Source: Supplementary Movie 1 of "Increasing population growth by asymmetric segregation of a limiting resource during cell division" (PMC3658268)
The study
The authors use automated time-lapse microscopy to follow single budding yeast cells and their lineages as they are moved from zinc-sufficient medium to medium poor in a transition metal (zinc, iron or copper), and ask whether cell-cycle regulation has a role in adaptation.

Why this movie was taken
It follows wild-type cells in low-zinc medium (LZM + 10 µM Zn2+), apparently after pre-adaptation in intermediate zinc. Cells grow in a flat layer in a flow cell at 30 °C. The view is grey bright field, a single panel with three separate small groups of cells. The strain also carries Cdc10-GFP (bud neck) and Acs2-mCherry (nucleus), used for tracking; neither is evident in the frames seen. Software prints a number on each tracked cell: blue for cells that divided at least once, red for cells that have not. Tracking ran backwards from the last image, so colours may be assigned with hindsight. Images were taken every 6 min; whether each movie frame is one time point is not stated. No clock or scale bar is visible.

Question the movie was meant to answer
After the shift to low zinc, which cells in each colony divide, and how often?

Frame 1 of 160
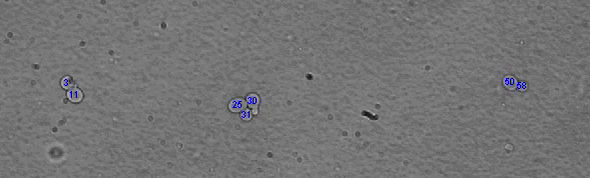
Each small group here is a founding family of budding yeast, in which a mother builds her daughter as a bud, sends a nucleus through the neck and then separates by septation. A cell commits to this in G1, at Start, once growth and nutrients allow; newborn daughters are smaller and usually wait longer. Zinc matters because hundreds of yeast proteins need it, including RNA polymerases, alcohol dehydrogenase and many transcription factors. From other work, falling zinc activates Zap1, which induces the uptake transporters Zrt1 and Zrt2 and the vacuolar exporter Zrt3, so cells can import more and spend stored zinc (PMC2535606), which buds inherit from their mothers. The experiment asks which cells keep dividing when that supply becomes limiting.

At the start, at least one cell is already in a cycle: cell 30 carries a small, unnumbered bud, so it has probably passed Start. A smaller pale body in the notch between 3 and 11 may be a second new bud. Cell 31, smaller and pressed against 25, and 58, smaller than 50, could be large buds or recent daughters; bright field cannot show whether their necks have closed. All seven numbered cells are marked as dividers, but tracking ran backwards, so this probably reflects later divisions. One frame cannot reveal zinc status or cycle rate.

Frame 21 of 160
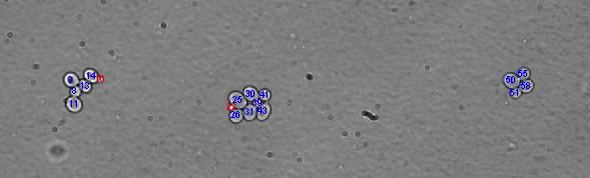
The families are still cycling briskly, so zinc supply has not yet held most cells at Start: seven numbered cells have become eighteen numbered cells and buds. Cell 30's bud has grown into 43, and 30 starts another, 41, around frame 13. Because the first bud was already visible in frame 1, the interval is at least about 12 frames, or 70 minutes if frames are 6 minutes apart, which suggests little G1 delay in this mother. A bud, 26, emerges against 31, and 55 and 51 appear between 50 and 58; parentage is uncertain where cells touch. The third group keeps pace, adding 13 and then 8 between its founders 3 and 11. Daughters are entering cycles too: 14, tracked as a bud from frame 2, carries its own from frame 19.

This growth is probably supported by uptake plus inherited zinc stores, diluted with each bud; the movie does not measure zinc. Cell 14 was already marked as a divider while still a bud, confirming that the marks record later fate. The newest buds on 14 and between 25 and 26 are the first marked as not dividing later in the record, hinting that fates will diverge.

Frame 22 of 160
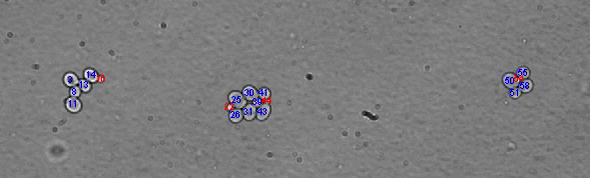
Two more cells have probably passed Start and begun budding, so zinc supply still permits new cycles in at least two families. A newly tracked cell appears between 41 and 43, and another among 50, 55 and 58, bringing the count from eighteen to twenty. At bud emergence, Cdc42 directs growth to one cortical site, where septins form the future neck. The number labels cover both sites, so the buds' outlines are hidden and their mothers are not certain. Cell 43 is a plausible mother for the first because of its size. For the second, 50 is likelier than 58, because a bright point sat on 50's edge there in frame 21. The labels may also lag emergence, since backward tracking can lose very small buds.

Both newcomers are marked as never dividing later. With the two first seen by frame 21, the newest buds now consistently carry this fate, as expected if their mothers can still finish cycles but these daughters inherit too little zinc to pass Start themselves. That remains a guess, because a lost track would look the same. The family of 3, 11 and 14 gains no new tracked bud.

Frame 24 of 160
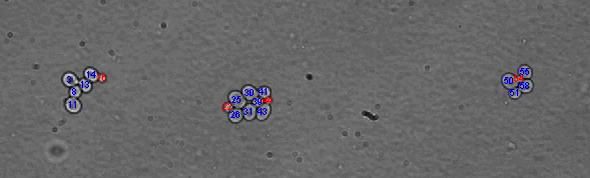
Most cells are enlarging buds they have already started, but one is probably starting a new one. A bright point appears on the edge of cell 3 facing 13 in frame 23 and is still there in frame 24, as expected for a bud just emerging after Start; it is not yet tracked, so the count stays at twenty. Across the niche holding 54, cell 55 is progressively displaced from 50 and loses its close contact with 58, which fits 54 swelling as a bud and wedging its neighbours apart. The bud between 25 and 26 also protrudes a little farther outward, while the other recent buds change too little to measure.

In budding yeast generally, actin cables carry secretory vesicles into the bud, where new membrane and wall let turgor expand it, so most growth goes to the daughter. Zinc supply is evidently still sufficient for this. The absence of new tracked buds is not evidence of arrest: if frames are 6 minutes apart, only about 12 minutes have passed, much less than one cycle.

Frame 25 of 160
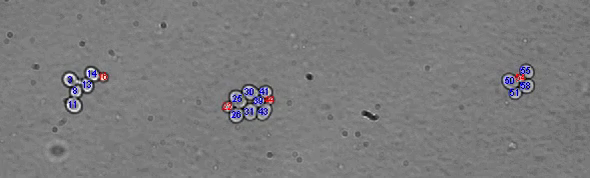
The families remain within cycles they had already started, and cell 3 is now clearly making a bud: the bright point on its edge has lengthened into a pale nub reaching across the gap toward 13. It is still untracked, so the count holds at twenty. This is how a bud should look soon after Start, when growth is focused at one small site on the mother. All three families have therefore begun new buds since frame 18 or so, which fits a zinc supply that still permits Start. The bud between 25 and 26 still bulges outward, and 54 still keeps 55 and 58 apart. Other bud growth is too small to separate from frame-to-frame flicker, as expected over a single frame.

One caution on parentage: the young bud between 41 and 43 also touches 39, so 39 cannot be excluded as its mother. Because 39 is small and probably a recent bud itself, 41 or 43 remains more likely, but the Cdc10-GFP neck signal would be needed to decide.

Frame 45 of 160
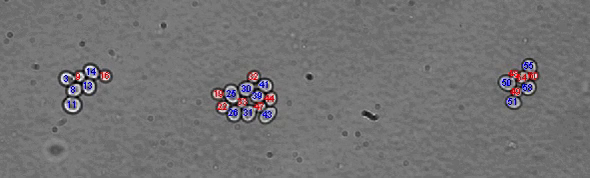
The older cells are still passing Start, so zinc remains sufficient for budding in all three families: the tracked count rises from twenty to twenty-eight. Seven of the eight newcomers (9, 32, 60, 19, 33, 47 and 49) are tracked between frames 28 and 35; 9 is the bud that 3 had begun by frame 23. The eighth has a clear mother: a bright point on 50's edge facing 54, present from about frame 38, grows out and is tracked between 50 and 55 in frame 44. If 50 also made 54, she took about 17 frames between these buds. In between, existing buds mainly enlarge: 19 grows outward beside 25, its probable mother, while 43 moves away from 39 as 47 expands between them.

All eight newcomers are marked as later nondividers, so budding is continuing in older cells while their newest daughters will not bud. Cell 16 remains small and visibly unbudded at least 24 frames after appearing, whereas 14 budded within about 17. This fits prolonged G1, perhaps because 16 has too little zinc to reach Start, though ordinary daughter delay remains possible. Cell 44 stays with 39 and 41 as 43 moves away, but a daughter can part from her mother after septation, so 44's mother stays open.

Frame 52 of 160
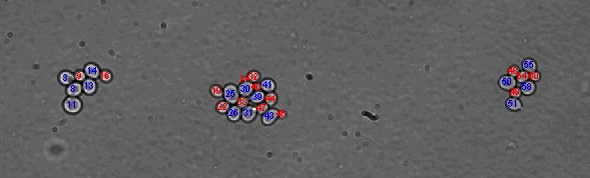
The families are drifting apart in cycle timing. Three new buds, all in the middle family, raise the tracked count to thirty-one. Cell 43 is the clearest mother: its free end carries a bright tip in frame 47 and a tracked bud by frame 49, as polarized growth through a new septin-bounded neck would produce. Another bud appears among 30, 39 and 41 by frame 48, parent uncertain. A speck at 30's edge in frame 51 becomes tracked cell 24 in frame 52, so 30 is its likely mother, though 32 touches it too. Two more buds are probably starting before the tracker registers them: a bright point on 31 facing 47 from frame 50, and a small nub on the outer edge of 51 in frame 52.

Zinc therefore still permits Start in some older cells of the middle and third families. The seven-cell family, however, has begun no visible bud since 9, which emerged in frame 23 and was tracked by frame 28. That gap is longer than 30's earlier interval of about 13 frames, suggesting that cycles are lengthening there, perhaps in G1 as zinc dilutes. Cell 16 also remains unbudded. All three newcomers are marked as nondividers, extending the mother-daughter contrast.

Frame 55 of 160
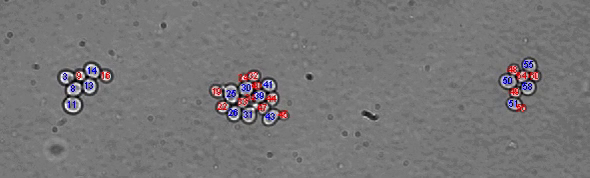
Older cells are still passing Start, now in the third family as well as the middle one. Cell 51 makes the clearest bud: the small nub on its outer edge, away from all neighbours, enlarges and is tracked by frame 55, about three frames after it first showed. Tracking therefore lags emergence.

Another bud is tracked between 33 and 39 from frame 53, raising the count to thirty-three. Cell 39 is a plausible mother, which would make 41 likelier for the earlier bud among 30, 39 and 41. The bright point on 31 beside 47 persists, and another appears on 25 facing 19 from frame 54; both may be incipient buds, still untracked.

Both tracked newcomers are later nondividers. The seven-cell family still starts none, about 32 frames after its last bud emerged, strengthening the case for slowed cycles there, perhaps through G1 delay as zinc dilutes.

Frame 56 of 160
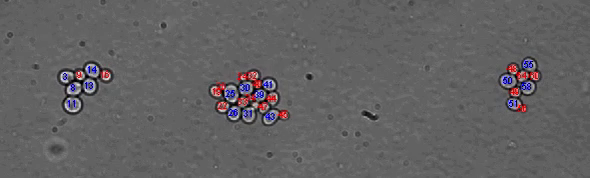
Cell 25 has very probably passed Start again: the bright point on its edge facing 19, present since frame 54, is now a tracked bud, bringing the count to thirty-four. The bud also touches 19, but 19 is marked as never dividing, so 25 is the likelier mother. If 19 is 25's previous daughter, as it appeared, budding beside her fits the axial pattern of haploid yeast, in which landmarks left at the last neck recruit Cdc42 nearby; ploidy is not given here.

On that reading, 25 took about 19-26 frames between buds, against roughly 13 for 30's earlier interval. This suggests that even cells still cycling are slowing, perhaps by waiting longer in G1 as zinc dilutes, though these are different mothers. The new bud is another later nondivider. The bright spot between 31 and 47 persists untracked, and the other two families add no cells.

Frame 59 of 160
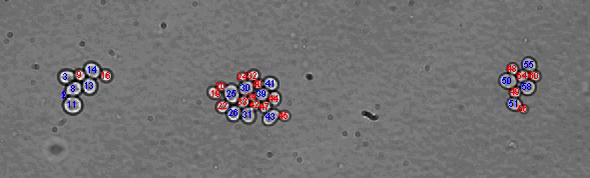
The seven-cell family is slowed rather than arrested: by frame 59 a small bud is tracked at the junction of 8 and 11, about 35 frames after its previous bud emerged. Cell 8, whose outline is drawn out toward that site in frames 57-58, is the likelier mother, though 11 is close. This supports the delay I inferred there, perhaps a longer G1, but shows that zinc still lets at least one older cell pass Start. The bud carries two overlapping numbers, 1 and 2, so here the backward tracking gives one visible body two identities.

Unlike every newcomer since frame 21, this bud is marked as a later divider, so my pattern of late-born daughters that never divide does not hold across families. One possibility is that slower division dilutes zinc less and gives cells time to raise uptake through Zap1, leaving this daughter better supplied; neither is measured here.

In the middle family, the bright body between 31 and 47 is tracked as a bud by frame 57, confirming my suspicion. Cell 31 is its likely mother, and it is another later nondivider. The total is now thirty-six visible cells and buds; the third family adds none.

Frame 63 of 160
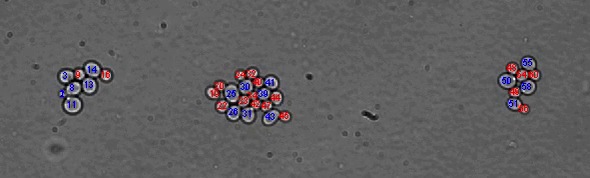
Most cells are filling buds they had already begun, but two older cells probably start new ones. A bright point forms on 11 beside the new bud at the 8-11 junction, clear by frame 62, and another on 50 facing 54 from frame 62, at the place where 50 made her previous bud. Neither is tracked separately, so the total of visible, tracked cells holds at thirty-six. If 50's point is a bud, she has taken about 24 frames since the last one, longer than the 17 or so before it. Inside the middle family, 39, 44 and 47 edge outward by a small, steady amount while 31 and 43 stay put. This fits the wedged buds 34 and 42 swelling and pushing their neighbours aside. Zinc is therefore still sufficient for polarized secretion and turgor-driven wall expansion, and for Start in some older cells.

Four frames are too few to show arrest, given recent intervals of about 20 frames. Cell 16 is more telling: still small and unbudded at least 42 frames after appearing, it makes ordinary daughter delay less likely and a prolonged G1 likelier, though low zinc as its cause remains inferred.

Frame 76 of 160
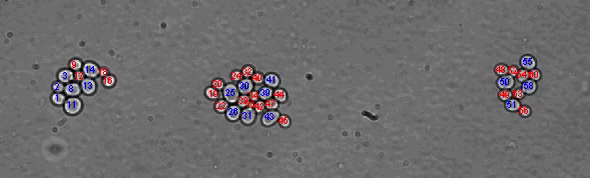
The seven-cell family is re-entering the cycle: after about 35 frames without a visible new bud, it has made four since frame 59, three of them now. Buds 2 and 1 sit beside 8 and 11 and are clearly separate by frame 65; 1 grew from the bright point on 11, so both mothers probably passed Start close together. Bud 12 emerges near frame 68 among 3, 14, 8 and 13. Bud 18, a bright extension of 14 from frame 71, soon pushes 16 away, about 52 frames after 14 began 16. This looks like a temporary G1 delay being released, perhaps as Zap1-driven uptake restores zinc, though this is not measured.

The middle family has become the slow one. It adds a single tracked cell by frame 76, probably 31's bud, seen as a bright point from frame 71, about 21 frames after the point that became 42. The third family adds two with clear mothers: 52 grows from 50, about 24 frames after her previous bud, and 53 from 58.

The total is forty-two. Buds 1 and 2 will divide, but the other new buds will not, so late birth alone does not fix fate.

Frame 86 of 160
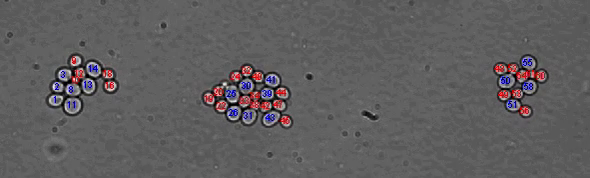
Each family has an older cell that appears to pass Start again, but the pace stays slow. Cell 25 is the clearest: a bright point at its edge beside 20 around frame 81 becomes a protruding, still untracked bud from frame 83, as 20 and 19 shift aside. Its previous bud emerged near frame 54, so this interval is about 27-29 frames, longer than the 19-26 I estimated before. This mother is still slowing, probably in G1, although zinc as the cause remains inferred.

A bud is also tracked between 54 and 60 from frame 84, and another among 12, 8 and 13 by frame 86. Both mothers are uncertain, both buds are later nondividers, and the tracked count reaches forty-four.

Existing buds keep filling: 42 and 47 are pushed outward while 43 stays put, as expected if 31's bud is swelling, and 18 displaces 16. Cell 16 is still unbudded about 65 frames after appearing, which looks increasingly like lasting arrest.

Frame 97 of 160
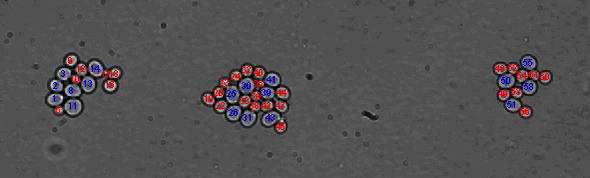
Older cells keep passing Start while their recent daughters stay unbudded, so budding continues but slowly. Four buds bring the tracked count to forty-eight, all later nondividers. Cell 25's bud is tracked by frame 88. Another appears by frame 90 among 30, 39, 40 and 41, mother uncertain. One tracked between 1 and 11 by frame 92 is probably 11's, because a bright point formed on 11's flank there from about frame 88, nearly 30 frames after she began bud 1. Cell 14 is the likely mother of the bud tracked between 14 and 18 in frame 97, about 24 frames after 18 emerged and so about half her previous wait.

Cell 43 probably starts a fifth bud, still untracked: a bright point appears at its end around frame 93, next to its previous daughter, 45. By frame 95, 45 has swung aside, so septation has probably freed it from the neck. The neighbouring site again fits axial budding. The earlier bud emerged near frame 47, making this roughly a 46-frame interval, close to the 52 frames 14 waited earlier and probably mostly G1. Zinc limitation remains the inferred cause. Cell 1 also brightens at the tip facing 8 and 11 around frame 96.

The third family adds no tracked bud, and 16 remains unbudded.

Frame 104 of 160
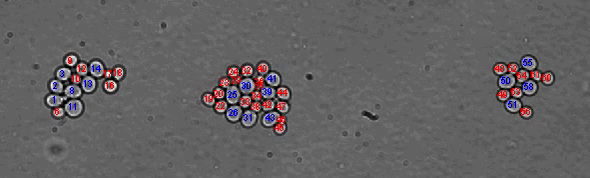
Budding is now concentrated in the middle family, where older cells still pass Start and their newest daughters stay out of the cycle. Three tracked buds raise the count to fifty-one, all later nondividers. The bright point on 43 is tracked by frame 101, confirming that mother's long interval. Another bud, tracked from frame 99 among 25, 30 and 24, swells and pushes 24 outward. Cell 30 is its likelier mother, because 25 budded near frame 81 and has been taking longer between buds. A third is tracked by frame 104 among 30, 39, 40 and 41 as 40 moves outward; its mother is unclear.

In the seven-cell family, buds begun earlier keep filling: 17 pushes 18 away from 14, and 6 enlarges beside 11. A bright point on 1 facing 11 may be an incipient bud, still untracked. The third family adds none, though 60 edges outward, probably as the bud beside it grows. Cell 16 remains unbudded after about 83 frames, consistent with lasting G1 arrest; low zinc as its cause is still inferred.

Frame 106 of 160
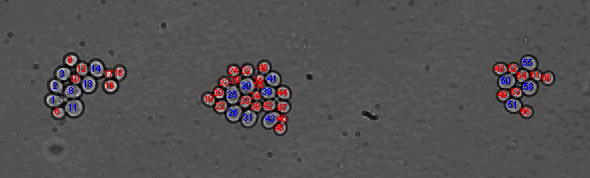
The cells are continuing cycles already under way rather than starting new ones: the count stays at fifty-one and no new bud is tracked. Cell 40 edges slightly farther from 30 and 41, and 18 very slightly from 14, as expected if the buds wedged behind them are still swelling, though both shifts are close to frame-to-frame flicker.

The most informative cell is 1, which stays drawn out toward the notch between 8 and 11, with the bright point persisting at that tip. This strengthens the case for an incipient bud, though it is still untracked and 11 lies close to the same spot. If it belongs to 1, a daughter that emerged near frame 61 began budding around frame 96, about 35 frames later. That fits her mark as a later divider and suggests that her G1 delay was temporary, unlike 16's so far; better zinc supply could explain this but is not measured. Two frames are too few to judge arrest elsewhere.

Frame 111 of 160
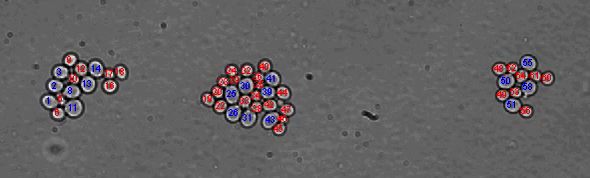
Cell 1 has passed Start: the bright point at her tip facing 8 and 11 is tracked as bud 5 by frame 108, bringing the count to fifty-two, and 1 is pushed outward as it swells. Cell 11 is close too, but is the likely mother of 6, tracked only 16 frames earlier, and 1 was already drawn out toward this site. On that reading, 1's early G1 delay ended about 35 frames after she emerged. Bud 5 is itself a later nondivider.

In the middle family, a pale, unnumbered patch occupies the junction among 42, 44 and 47 from frame 107, as 47 moves away. Light already gathered at this junction in the preceding frames, so it may be a gap between packed cells or a small trapped body rather than a new bud; only clear growth would show that one of its neighbours is dividing.

Cell 58 now carries a small protruding nub, probably a new bud about 45 frames after she began 53. Bright points on 31 and 26 from about frame 108 may be incipient buds too. Cell 16 remains unbudded.

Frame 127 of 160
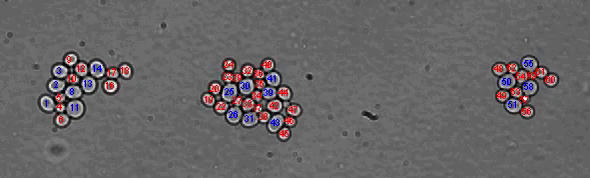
Older cells pass Start again in all three families, now including the quiet third one. Five buds bring the tracked count to fifty-seven, four by frame 119. In the third family, 57 grows from the nub on 58, confirming that suspicion, and is its first new track in about 33 frames. Another, 59, follows by frame 124 as 61 moves away from 54. Bud 37 grows from the bright point on 31, about 37 frames after the previous one on this cell and well beyond the 21 before that, suggesting a still longer G1. The bright point on 26 likewise makes 26 the likelier mother of 27, though 25 is close; 11 or 1 could have made 4.

All five are marked nondividers, but this is now weaker evidence of arrest: cell 1 needed about 35 frames to bud, and little of the record remains. Cell 16, unbudded for about 106 frames, is stronger evidence, though low zinc remains inferred. The body among 42, 44 and 47 has not clearly grown in 20 frames, so it is not behaving as a bud.

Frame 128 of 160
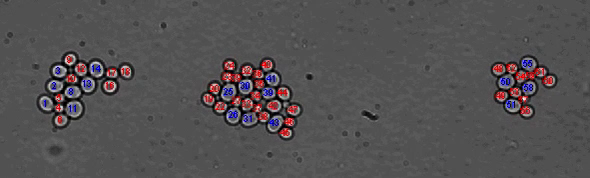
The families remain within the cycles they had already begun: the tracked count holds at fifty-seven and no cell clearly starts a bud. The youngest buds, including 27 and 37 in the middle family, grow too little to measure, as expected over a single frame when recent intervals between buds have lengthened to about 25-45 frames. This pause therefore says nothing about arrest or zinc supply.

Cell 45 shifts slightly around 43 toward 46 while its neighbours hold their places. It probably pivots as a loose, already separated daughter, which agrees with my earlier reading that septation had freed it. The step is small, however, and need not mean that 43 is budding again.

The pale body among 42, 44 and 47 is unchanged. A similar patch lies among 34, 37 and 42, so such patches need not be buds, though a small trapped body remains possible. Cell 16 remains unbudded.

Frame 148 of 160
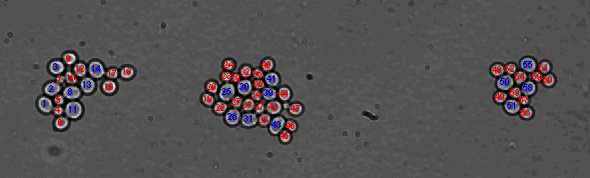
Budding has slowed sharply, while buds from earlier cycles finish filling: only one new cell, 7, is tracked in 20 frames, against five over the preceding comparable stretch, bringing the count to fifty-eight. Bud 7 shows as a bright point beside 10 from about frame 138 and is tracked by frame 145 among 2, 3 and 10, as 2 and 3 are pushed apart. Cell 2 is a plausible mother, since she is marked as a divider and I had assigned her no earlier bud, but 3 and 10 touch it too. If it is hers, this daughter waited about 80 frames before budding, so prolonged G1 need not be permanent arrest.

In the third family, 59 separates from 54 and 61 is displaced outward, as expected from continuing bud growth. Cell 43 becomes more elongated as 45 and 46 spread away. She may be polarizing for another bud about 55 frames after her last emerged, but none is visible. Cell 16 remains unbudded after about 127 frames. Deepening zinc shortage could explain the slowdown, though crowding or other nutrients remain possible.

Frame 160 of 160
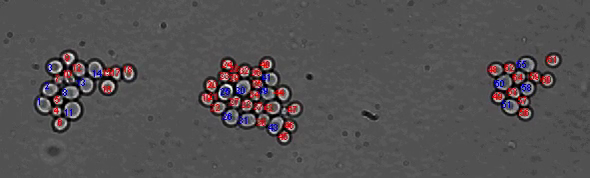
Older cells still pass Start at long intervals: three new buds in twelve frames, against one in the previous twenty, bring the tracked count to sixty-one. Bud 15, between 14 and 17, shows as a bright point on 14 from frame 150 and is tracked by frame 156, about 55 frames after 17 emerged. Her earlier waits were about 52 and then 24, so she has not slowed steadily. Bud 21, between 19 and 25 by frame 154, is probably 25's, because 25's edge brightens there. The third, tracked by frame 150 among 24, 32, 23 and 29, touches mainly nondividers, so one of them may be budding despite its label, though 30 lies close by. The pale body near 42 and 47 shifts toward 43 and 46 in frames 150-153 and back, so it is more likely a loose particle than a bud. Cell 61 drifts free, showing it has separated, while 43 shows no bud.

Eighteen of the sixty-one cells end marked as dividers, mostly early-born, although late-born cells had little time to divide. Cell 16, unbudded for about 139 frames, best supports lasting arrest. It has not stopped growing, however: its outline is about a quarter wider than in frame 63, while 11's widened by only about 6 percent. Prolonged G1 is the simplest reading, but zinc shortage as its cause remains inferred.

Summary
Budding yeast commit to division at Start in G1, then grow a bud that septation separates. Seven founding cells became sixty-one tracked cells in all three families. Budding was fast at first, reaching eighteen cells by frame 21 (about 2 h if frames are 6 minutes apart), then slowed: twenty-eight by frame 45, thirty-six by 63, forty-eight by 97, fifty-seven by 127.

Bud emergence timed the mothers better than tracking, which lagged by several frames. Cell 30 rebudded after at least 12 frames. Later probable intervals lengthened in several mothers: about 17 then 24 frames for 50, 21 then 37 for 31, 27 for 25, 45 for 58 and 46 for 43. Slowing was not uniform: 14 took about 52, 24 and 55. The seven-cell family began no visible bud for about 35 frames, then four during frames 59-76. Cells 50 and 51 show no later bud of their own after those begun near frames 62 and 52.

Most daughters tracked after frame 21 stayed unbudded while some older cells continued. Prolonged G1 is the simplest reading, since cells rest unbudded between buds. Known Zap1-driven uptake and inherited zinc stores could explain both slowing and recovery, but neither zinc nor Zap1 was visible here.

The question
The movie answers partly. Which cells divide is fairly clear: eighteen of sixty-one are marked as dividers, sixteen of them present by frame 21, plus 1 and 2, born during frames 59-65. Frames 45 and 160 show this best: twelve nondividers already present at 45 stay so marked for another 115 frames. Later nondividers had less time, and daughters can be slow: cell 1 budded about 35 frames after emerging.

How often is clear per family: 16, 26 and 12 new tracked cells from 2, 3 and 2 founders, about three per divider on average. Counts for single mothers are good only where a bud starts as a bright point on an exposed edge, as on 14, 43, 50 and 58. Elsewhere packed cells hide the mother, and one bud (tracked by frame 150) touches mainly nondividers. Without a zinc-sufficient comparison, the movie cannot attribute slowing to zinc.

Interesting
A nondividing daughter keeps growing. Cell 16's outline widens by about a quarter between frames 63 and 159, while 11's widens by about 6 percent, so changing cell rims alone do not explain it and small size alone may not block Start. Fairly sure for this cell, but only one was measured well. Measure volume, with Whi5 localization to confirm G1, then restore zinc to see whether arrest is reversible.

Mothers and daughters differ in fate. Mothers may retain more zinc, or daughter-specific Ace2, itself a zinc-finger protein, may delay Start, as reported in other work through lower *CLN3* expression (PMC2756959). The vacuole could matter beyond storing zinc, since yeast lacking a functional vacuole arrest in early G1 (PMC4586482). The contrast is fairly secure for early daughters, but its cause is a guess. Image a zinc sensor and the vacuole in mother-daughter pairs, and compare *ace2* and *zrt3* mutants.

The seven-cell family paused, then produced the only late-born dividers. A pause might let cells rebuild zinc before sharing it with daughters. Low confidence: this is one family, chance could explain it, and 12 and 18, born after the same pause, did not divide. Follow many lineages with a Zap1-target reporter such as ZRT1, and ask whether longer maternal pauses predict daughters that divide.

